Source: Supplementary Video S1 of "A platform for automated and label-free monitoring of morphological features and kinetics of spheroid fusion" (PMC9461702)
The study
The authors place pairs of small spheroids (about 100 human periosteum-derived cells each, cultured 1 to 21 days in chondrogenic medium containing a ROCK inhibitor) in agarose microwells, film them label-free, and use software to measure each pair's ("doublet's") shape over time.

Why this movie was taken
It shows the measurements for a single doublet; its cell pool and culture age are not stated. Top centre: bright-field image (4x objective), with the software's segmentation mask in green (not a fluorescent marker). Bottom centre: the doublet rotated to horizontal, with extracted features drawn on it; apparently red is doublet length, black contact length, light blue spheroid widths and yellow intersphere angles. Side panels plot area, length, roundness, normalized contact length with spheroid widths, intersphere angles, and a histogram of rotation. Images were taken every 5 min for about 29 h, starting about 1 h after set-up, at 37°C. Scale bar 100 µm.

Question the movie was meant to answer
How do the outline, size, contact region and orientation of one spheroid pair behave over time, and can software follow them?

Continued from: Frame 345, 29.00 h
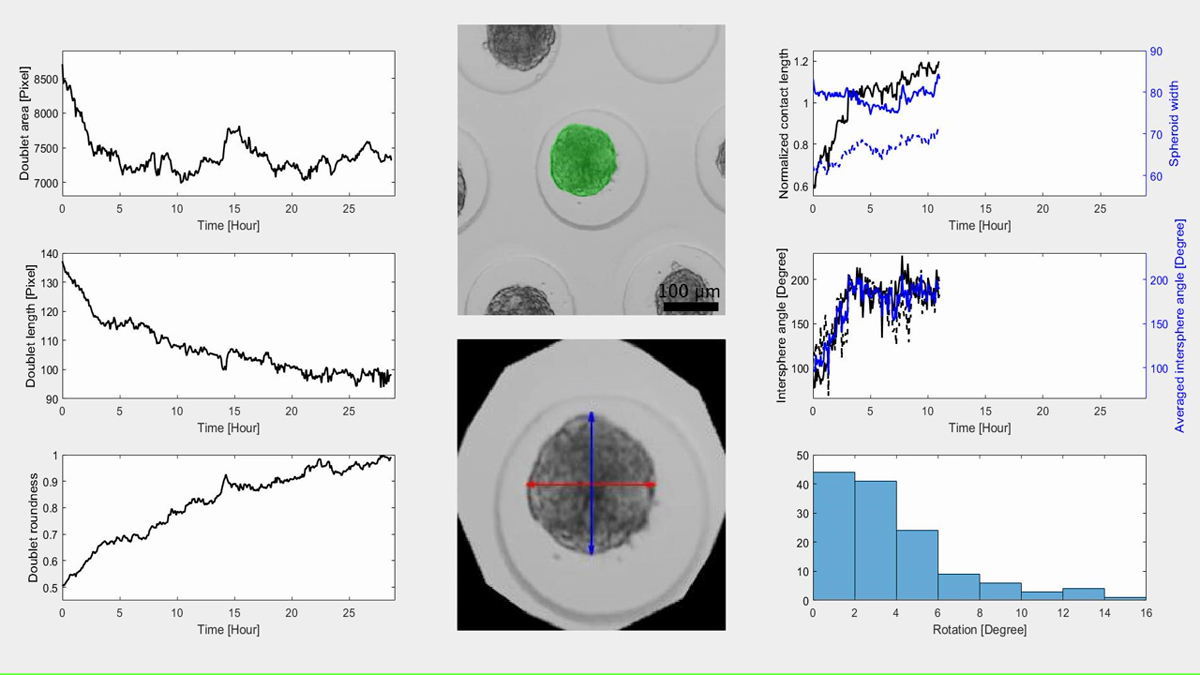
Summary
Two unequal spheroids of periosteum-derived cells fuse into one body. Cell-cell adhesion and probably cortical tension act like a surface tension, while crowded cells and any matrix resist flow; no molecule was imaged. The pair starts with a narrow neck and sharp notches (roundness about 0.5). By 3.5 h the neck has nearly disappeared: normalized contact rises from 0.6 to above 1, flanks bow outward and length falls from about 137 to 115. Length then stalls until about 7.5 h while the body swings in its well. Rounding resumes in bouts, and by 12 h (roundness 0.83) the parents cannot be told apart by outline. A new taper then forms at the former larger partner's end, area expands temporarily around 15 h, and both ends are equal again by about 18 h. After about 22 h the body fluctuates around a near-circle, ending near length 98. Surface cells or blebs keep protruding, so the outer layer stays active. Cell mixing inside remains unseen.

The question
Largely answered for this pair. Outline and size are followed throughout: fast contact closure (0 to 3.5 h), plateau (7.25 h frame), renewed rounding (11.97 h) and near-circularity (21.75 and 29.00 h). The roundness score follows the outline's axis ratio, so its late values near 1 are genuine (the image panels are slightly stretched vertically), but it misses corners and tapers. The contact region is followed only until about 11.1 h, and its angles become noisy once the notches fill, because single surface cells can shift them. "Contact" then means outline width, not a visible boundary between populations. Orientation is the weakest measurement: the histogram gives step size, not direction, and stops near 11 h although the body keeps turning. One doublet cannot show generality, but the authors' other movies help: this same doublet is their Y-pool, day-7 example, and a V-pool day-7 pair fuses more slowly, passing contact 1 only at about 8 to 10 h.

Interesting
1. Late rounding costs no projected area. Area falls about 15% overall, nearly all by 5 h, whereas rounding a cigar-shaped body at constant volume should remove roughly another 10% after that. If the body were a solid of revolution, its volume would dip by about a tenth by 5 h and return to its start by about 18 h. Early compaction that later relaxes, or thickening followed by flattening, could do this; net compaction is not required. The V-pool day-7 pair shows the same flat late area. Moderately sure, because thickness is unseen. Test: light-sheet volume imaging.

2. Fusion advances in bouts. The pause at about 4 to 7.5 h could mean that jammed cells or matrix yield intermittently, or that recovering contractility after ROCK inhibition restarts flow. In other aggregates a ROCK inhibitor lowers surface tension [PMC3563668], and mesenchymal spheroids depart from the liquid-drop model [PMC7387529]. In the authors' V-pool movie a day-1 pair rounds quickly while a day-21 pair lingers near roundness 0.7 for hours, so maturation probably adds resistance. The pause is clear; its cause is a guess. Test: many doublets, with inhibitor kept or washed out, myosin reporters and cell tracking.

3. The body turns, reverses and even swaps its tapered end. A surface bleb that stays beside the former smaller end shows that the taper, not the body, changed ends at about 11.6 h. Surface tension should not build a new taper, so rolling out of the plane or cells shifting along the body is likelier. Surface traction could drive the turning; local fluid flow remains possible. Rotation and the swap are fairly certain, their cause is not. Test: fluorescent nuclei in two colours, tracer beads, inert spheres and actomyosin inhibition.

